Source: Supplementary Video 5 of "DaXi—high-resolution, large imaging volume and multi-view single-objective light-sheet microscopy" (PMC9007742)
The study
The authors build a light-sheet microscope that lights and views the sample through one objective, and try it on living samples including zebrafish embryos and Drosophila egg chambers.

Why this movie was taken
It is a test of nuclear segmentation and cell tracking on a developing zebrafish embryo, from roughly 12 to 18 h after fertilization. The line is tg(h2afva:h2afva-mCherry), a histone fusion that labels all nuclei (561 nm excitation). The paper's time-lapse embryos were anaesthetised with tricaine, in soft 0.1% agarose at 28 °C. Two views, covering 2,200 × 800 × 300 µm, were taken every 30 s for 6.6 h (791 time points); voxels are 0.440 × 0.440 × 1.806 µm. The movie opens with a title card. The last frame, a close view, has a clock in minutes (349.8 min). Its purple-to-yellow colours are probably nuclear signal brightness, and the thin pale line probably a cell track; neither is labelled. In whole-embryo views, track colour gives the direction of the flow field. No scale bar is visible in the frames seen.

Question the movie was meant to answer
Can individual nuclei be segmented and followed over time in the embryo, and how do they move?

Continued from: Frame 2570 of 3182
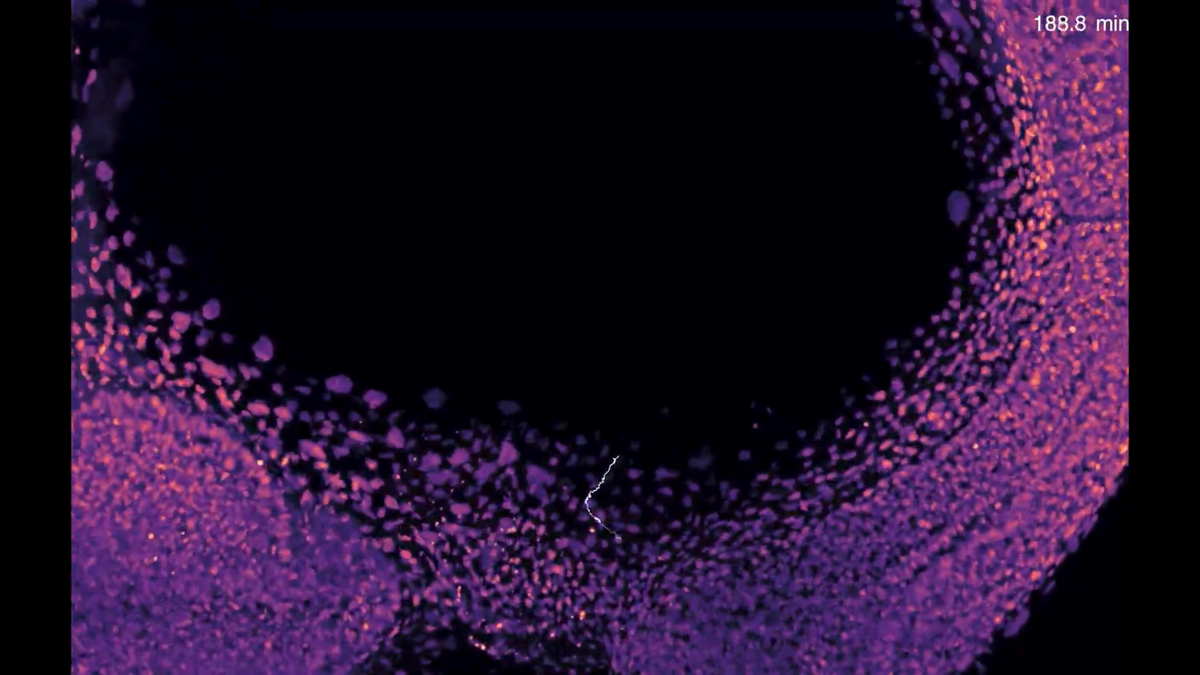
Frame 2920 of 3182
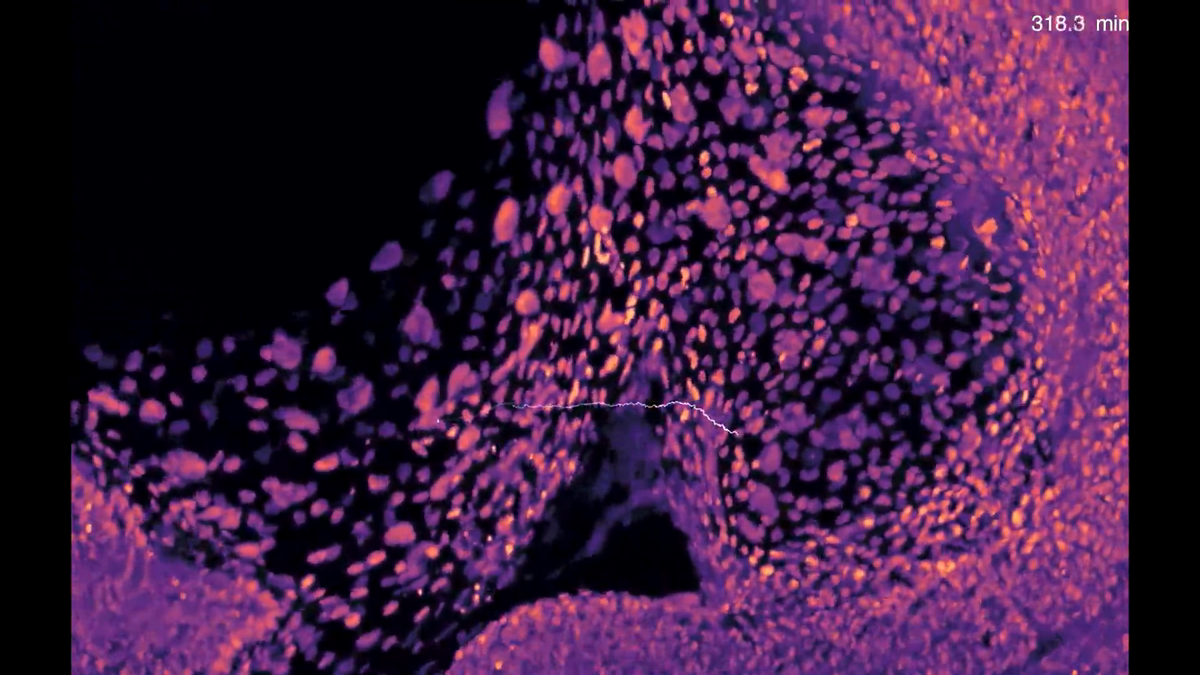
The embryo is carving its yolk extension from the yolk ball while the tail lobe lifts free, between about 15 and 17.3 h. The notch opens mainly after 254 min, and its yolk-side nuclei become crowded and slender as they line up toward its apex, as a tightening surface fold would produce.

The traced cell, after its earlier turn, moves steadily trunkward until about 290 min, then veers toward the tail base. The view follows the cell, but measured against its fixed path the nuclei around it, large and small, move and veer the same way. Its closest neighbours cover nearly the same distance, and clear large nuclei farther away about three-quarters of it. The yolk surface is therefore probably shifting together and carrying the cell, with some whole-embryo drift possible. Any slip of surface ectoderm over the yolk syncytial layer is at most a few nuclear widths, and the cell's layer is unconfirmed.

Many large nuclei brighten while keeping pace with their neighbours, which supports their rising into depth. The cell was already trunkward of the notch before its apex reached the old path, so my earlier inference of bridging tissue from tracks crossing the opening was weak; the faint strand still there is better evidence.

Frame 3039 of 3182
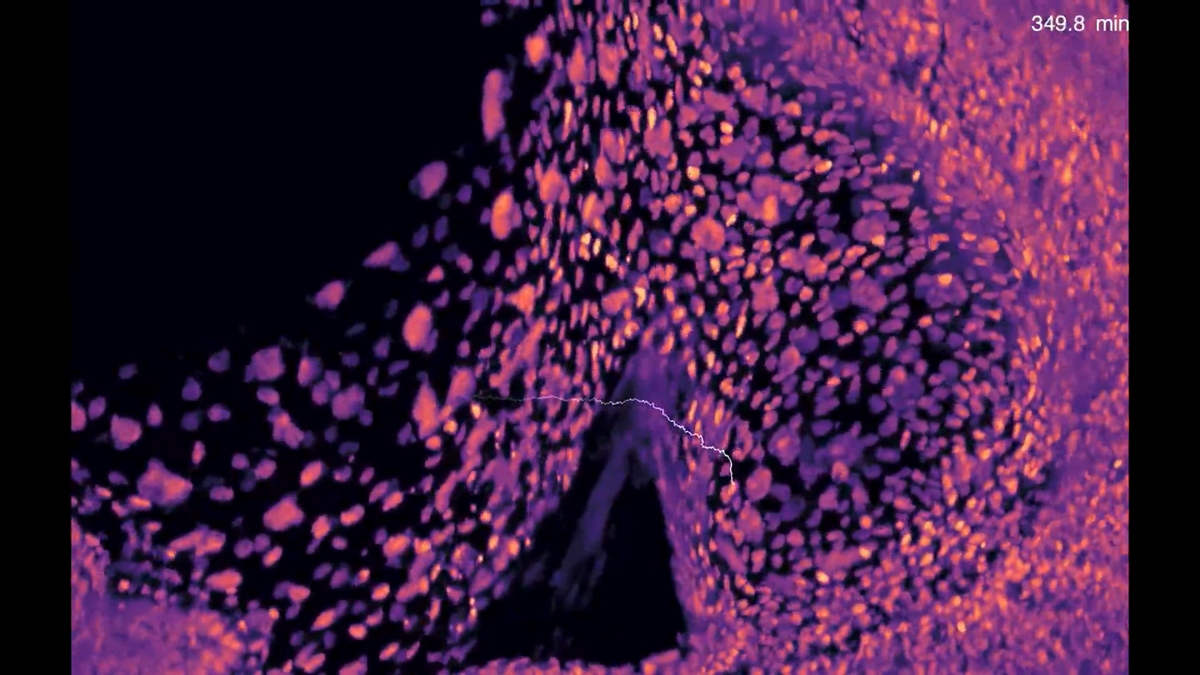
The embryo is deepening the fold between yolk ball and yolk extension, from about 17.3 to 17.8 h, after which the clock stops. The tail pulls away from the apex, turning the notch into a tall, narrow wedge. The faint strand inside it becomes a long, steep band, as a thin sheet stretched between separating tissues would. Slender nuclei on the trunk side align with the wedge's edge, perhaps because the epithelium there is under tension.

The view keeps following the cell, so the head margin sliding away is not a headward movement. Allowing for that, nuclei on both sides of the notch still shift trunkward, those on the trunk side also toward the tail base and those on the head side away from it, so the surface is spreading unevenly rather than moving as one plate.

The traced cell keeps pace with its large and small neighbours until about 340 min. It then turns sharply and moves toward the tail base faster than they do, gaining roughly two nuclear widths, largely in one abrupt step. A short local slide is possible, but so is a tracking switch to an adjacent nucleus. Its track still shows no division.

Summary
The zebrafish embryo lengthens as its tailbud grows, segments its paraxial mesoderm, and reshapes the yolk beneath the tail. H2A-mCherry shows nuclei only, so tissue names are inferred from position and shape. The first pass is shown in a slowly turning view, so distances are best judged in the later, steadier replays. Between about 93 and 120 min the embryo itself seems to roll or sink, taking the trunk behind the head out of the imaged depth. At about 14 h (124.5 min) the tail end is a blunt mound. Between about 15 and 16 h somite clefts become clear in the trunk, then appear closer to the tail. This fits head-to-tail segmentation, although changing depth prevents a count. From about 15 h the tail lifts into a free lobe. A notch opens beneath it, mainly after 16 h, and becomes a tall wedge by 17.8 h (349.8 min), probably as the yolk extension separates from the yolk ball. The gap from tail to head narrows from roughly a quarter of the embryo's width at 83 min to under a tenth at 371 min. Their near-contact in the turned view is perspective. Convergence, intercalation and progenitors leaving the bud probably drive extension, with tissue compaction also reported in other work (PMC7612712), but none was seen directly. Apparent shortening later in the movie is replay.

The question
Partly. At 375 min (frame 1100), individual nuclei are labelled across yolk surface, trunk, tail and head. They look well separated where sparse, but correctness cannot be judged in crowded tissue. Tracks (frames 1492 to 1982) show neighbours often moving together, with direction differing by region: frequently along the axis beside the posterior trunk, more mixed in the tailbud, and curving toward the tail base near the notch. The burst of parallel motion at about 93 to 105 min is probably whole-embryo rolling. One cell (frames 2570 to 3039) is followed for about four and a half hours, from 77 to 350 min: headward, toward the yolk centre, trunkward, then toward the tail base. Much of this is shared with its neighbours. No division was resolved, and no manual check or error rate is shown, so lineage tracking remains untested here.

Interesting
The traced cell does not simply ride with its neighbours. Between about 109 and 202 min it gains some four nuclear widths on them toward the yolk centre, then moves largely with them, with large nuclei sharing most of its later trunkward motion. It may slide between surface ectoderm and the yolk syncytial layer, where other work reports posterior-to-anterior cell migration linked to yolk extension formation (PMC2198918). Confidence is low, since its layer is unknown and the tracker could have switched nuclei, as its abrupt last step also suggests. Labelling the two layers separately and checking the track by eye in depth would test this.

Nuclei beside the notch become slender and line up with its edges, while a faint strand inside it lengthens. The epithelium may be folding and under tension as the yolk extension forms. The shape change is fairly clear, but tension is a guess and foreshortening contributes. Laser cuts with a membrane marker would measure recoil, and local actomyosin inhibition could test whether contraction drives folding.

Tailbud tracks look shorter and more mixed than those beside the posterior trunk, as expected if cells mix before entering ordered tissue. Confidence is low, because overlapping tracks obscure direction. Subtracting bulk motion and measuring neighbour exchange in three dimensions, checked with photoconverted clusters, would test it.

